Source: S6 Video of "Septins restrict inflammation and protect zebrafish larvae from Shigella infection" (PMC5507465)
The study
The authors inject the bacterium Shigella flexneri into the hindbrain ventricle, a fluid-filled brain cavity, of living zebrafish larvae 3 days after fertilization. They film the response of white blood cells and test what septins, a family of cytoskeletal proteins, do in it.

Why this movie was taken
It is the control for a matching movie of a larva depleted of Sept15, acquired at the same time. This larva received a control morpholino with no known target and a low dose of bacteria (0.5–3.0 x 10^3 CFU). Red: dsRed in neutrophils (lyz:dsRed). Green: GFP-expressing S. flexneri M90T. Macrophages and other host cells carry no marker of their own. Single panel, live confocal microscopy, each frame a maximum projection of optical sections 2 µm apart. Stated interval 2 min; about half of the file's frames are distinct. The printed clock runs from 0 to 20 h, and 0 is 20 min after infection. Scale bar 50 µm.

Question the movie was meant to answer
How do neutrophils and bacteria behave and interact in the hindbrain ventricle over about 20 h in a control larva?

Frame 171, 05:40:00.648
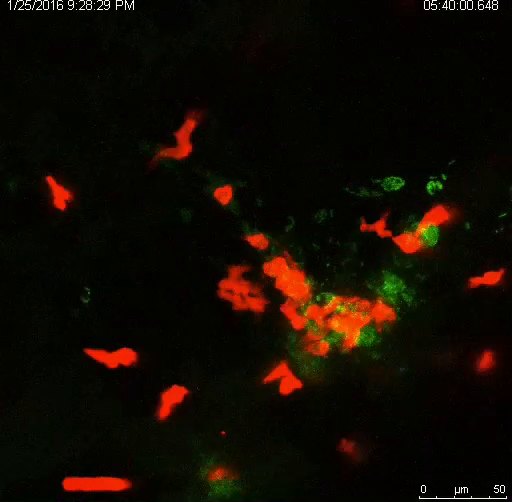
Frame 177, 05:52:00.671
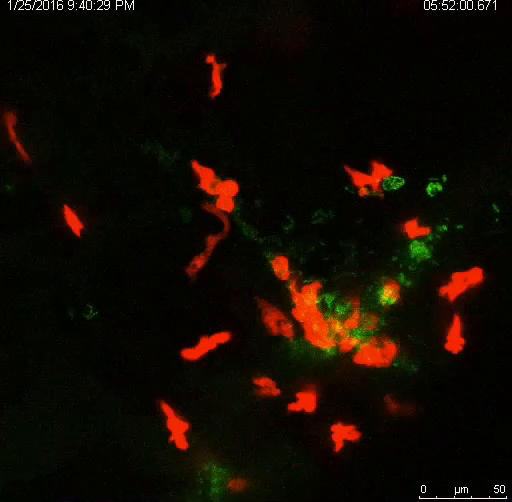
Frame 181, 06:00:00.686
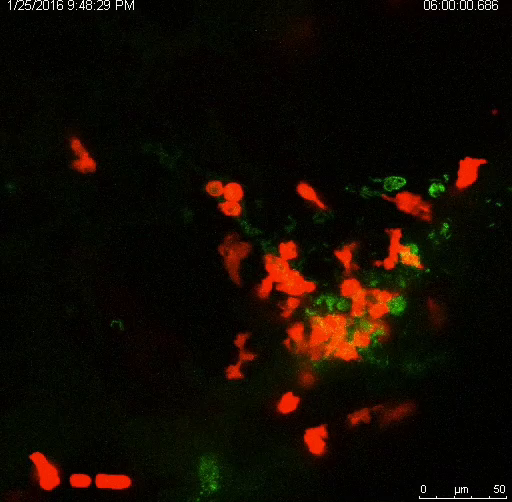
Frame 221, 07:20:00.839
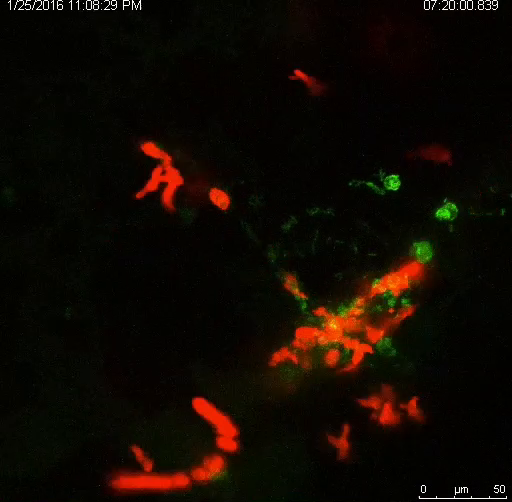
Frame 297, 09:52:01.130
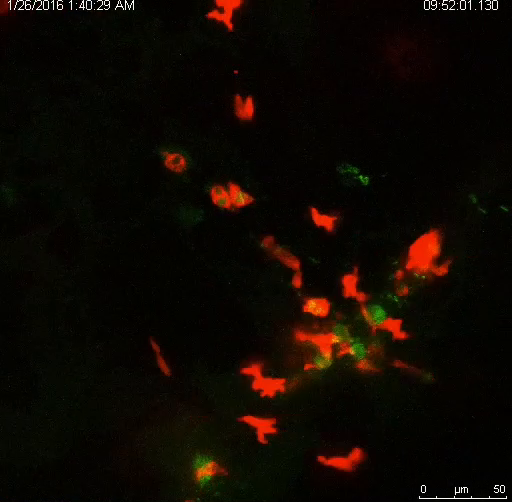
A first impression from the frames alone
A stationary GFP-filled neutrophil seems to lose its dsRed rim: some 'unlabelled host cells' may be former neutrophils. Seen: at 8:00 a round cell has a dsRed rim and a GFP-rich centre. At 8:32 and 9:08 a round GFP body lies at almost the same place, with less dsRed around it each time. Over the same period the core changes from a neutrophil mass into rounded GFP bodies about the size of a rounded neutrophil, and dim, orange-looking cells appear among them. Inference: a neutrophil may have filled with bacteria, stopped, and lost its cytoplasmic dsRed through leakage or degradation. Some GFP bodies that the notes assign to macrophages would then be dying or spent neutrophils. Identity between the sampled frames is not proven, and a macrophage swallowing neutrophil remains would look similar.

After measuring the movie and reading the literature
Bacteria-filled neutrophil keeps its red label
A round, bacteria-filled white blood cell that seemed to be losing its red label in sampled frames kept that label for about 90 minutes while its green bacterial signal rose, so it does not show that unlabelled green bodies in this control larva are former neutrophils.

First, what cannot be tested here: no macrophage marker, no membrane-integrity dye and no single optical sections. The identity and viability of any green body in this movie stay unproven.

When neutrophils meet Shigella in the zebrafish hindbrain ventricle, some fill with bacteria and die, and neutrophils also eat dead infected macrophages. A round green body without red could be either. The first reader thought one body could be watched losing its red rim between 8:00 and 9:08.

The cell is there: at frame 241 a round cell with red rim and green centre sits where the GFP streak meets the swarm. The loss is not. In that one cell, red is 116-132 at frames 237-245, dips to 109 at 267, and is back at 115-134 at 275-281; the rim is 133 at 241 and 129 at 275. Green in its core rises from 82 to about 150, so the merge turns greener while red stays. The cell also seems to have crawled about 12 um and back. Two other filled neutrophils in the same larva keep visible red for nearly three hours, with a moderate decline that overlapping neighbours partly explain. So 0 of 3 filled cells turned into an unlabelled body in the frames measured.

One result points the other way. At 9:28-9:32, after the claimed window, red in the cell falls about 40% and recovers only partly. Green falls too and the cell shifts, so a depth change or an early leak are both possible. It is then lost among bright neutrophils.

Could the measurement see real loss? In the high-dose larva of S3, in 2 of 2 cells chosen because they looked like it, red fell while green stayed: from 108 to 42 in about 6 min, and from 122 to 71 in about 30 min. So filled neutrophils can become unlabelled green bodies at high dose; I did not count how often, and S2 was not tested. In the control movie, one conspicuous unlabelled sphere showed no red of its own for almost all of 4:00-9:50; the other green bodies were not followed.

The paper already reports that neutrophils fill and die at high dose, and calls dsRed- GFP+ cells in this movie dying macrophages. Its Fig 3A shows no fall in neutrophil number at low dose in control larvae at 6 h. The nearest other opened paper, PMC3764221, reports scavenging and rupture of infected leukocytes. What remains is a caution that single green bodies cannot be assigned without a second marker. Score low.

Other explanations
1. dsRed leak within 241-275 (first reader): against it, red at 275-279 (119-134) is as at 237-245; for it, only the transient dip to 109. ~5%.
2. Leak starting after 9:28: for it, red stays below its earlier level at 287-291; against it, GFP falls by a similar share at 285 and the cell moves (depth change), unlike both S3 cells whose GFP stays. ~20%, outside the claimed frames.
3. Macrophage holding neutrophil remains: no mpeg1 marker, cannot be excluded; even rim and apparent crawling at 247-251 favour a neutrophil (inference). ~10%.
4. Chance overlap in depth: rim and GFP stay concentric for most of an hour or more; no z-stack. ~5%.
5. Surrounding unlabelled bodies are dying macrophages (authors): consistent with 1 sphere followed without own red; the other bodies were not followed, so their identity is untested.
(Rivals 2-4 are not mutually exclusive with the main measurement.)

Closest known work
Nearest: PMC5507465 (source, opened) already states neutrophil filling and death at high dose and calls dsRed- GFP+ bodies dying macrophages; no single-cell dsRed trace in what I read.
PMC3764221 (opened, passages): same pathogen and host; neutrophils scavenge dead infected macrophages; infected leukocytes TUNEL+, EM membrane rupture. Differs: no dsRed loss traced in those passages.
PMC8298094 (opened, passages): rounded neutrophils release cytoplasmic balloons in wound swarms and debris loses fluorescence; no bacteria-filled cell becoming unlabelled.
PMC6980646 and PMC10184671: search hits, not opened.
Left as new: nothing for S6; only the timing of dsRed loss in two S3 cells, a detail of reported neutrophil death.

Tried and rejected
Automatic tracking at 247-251 and after 289 (slipped, rows discarded). Sphere as alternative target: no dsRed origin seen, weak link 151-159. Global dimming for the 283-285 fall: rejected, nearby sphere unchanged. S3 'body 2' gradual loss: tracker jumped to a green neighbour near 245; orange cell persists to 321 by eye. S6 upper-left filled cells after ~383: tracker lost them, rows discarded. Duplicate frames: kept frames 215-285 all differ.

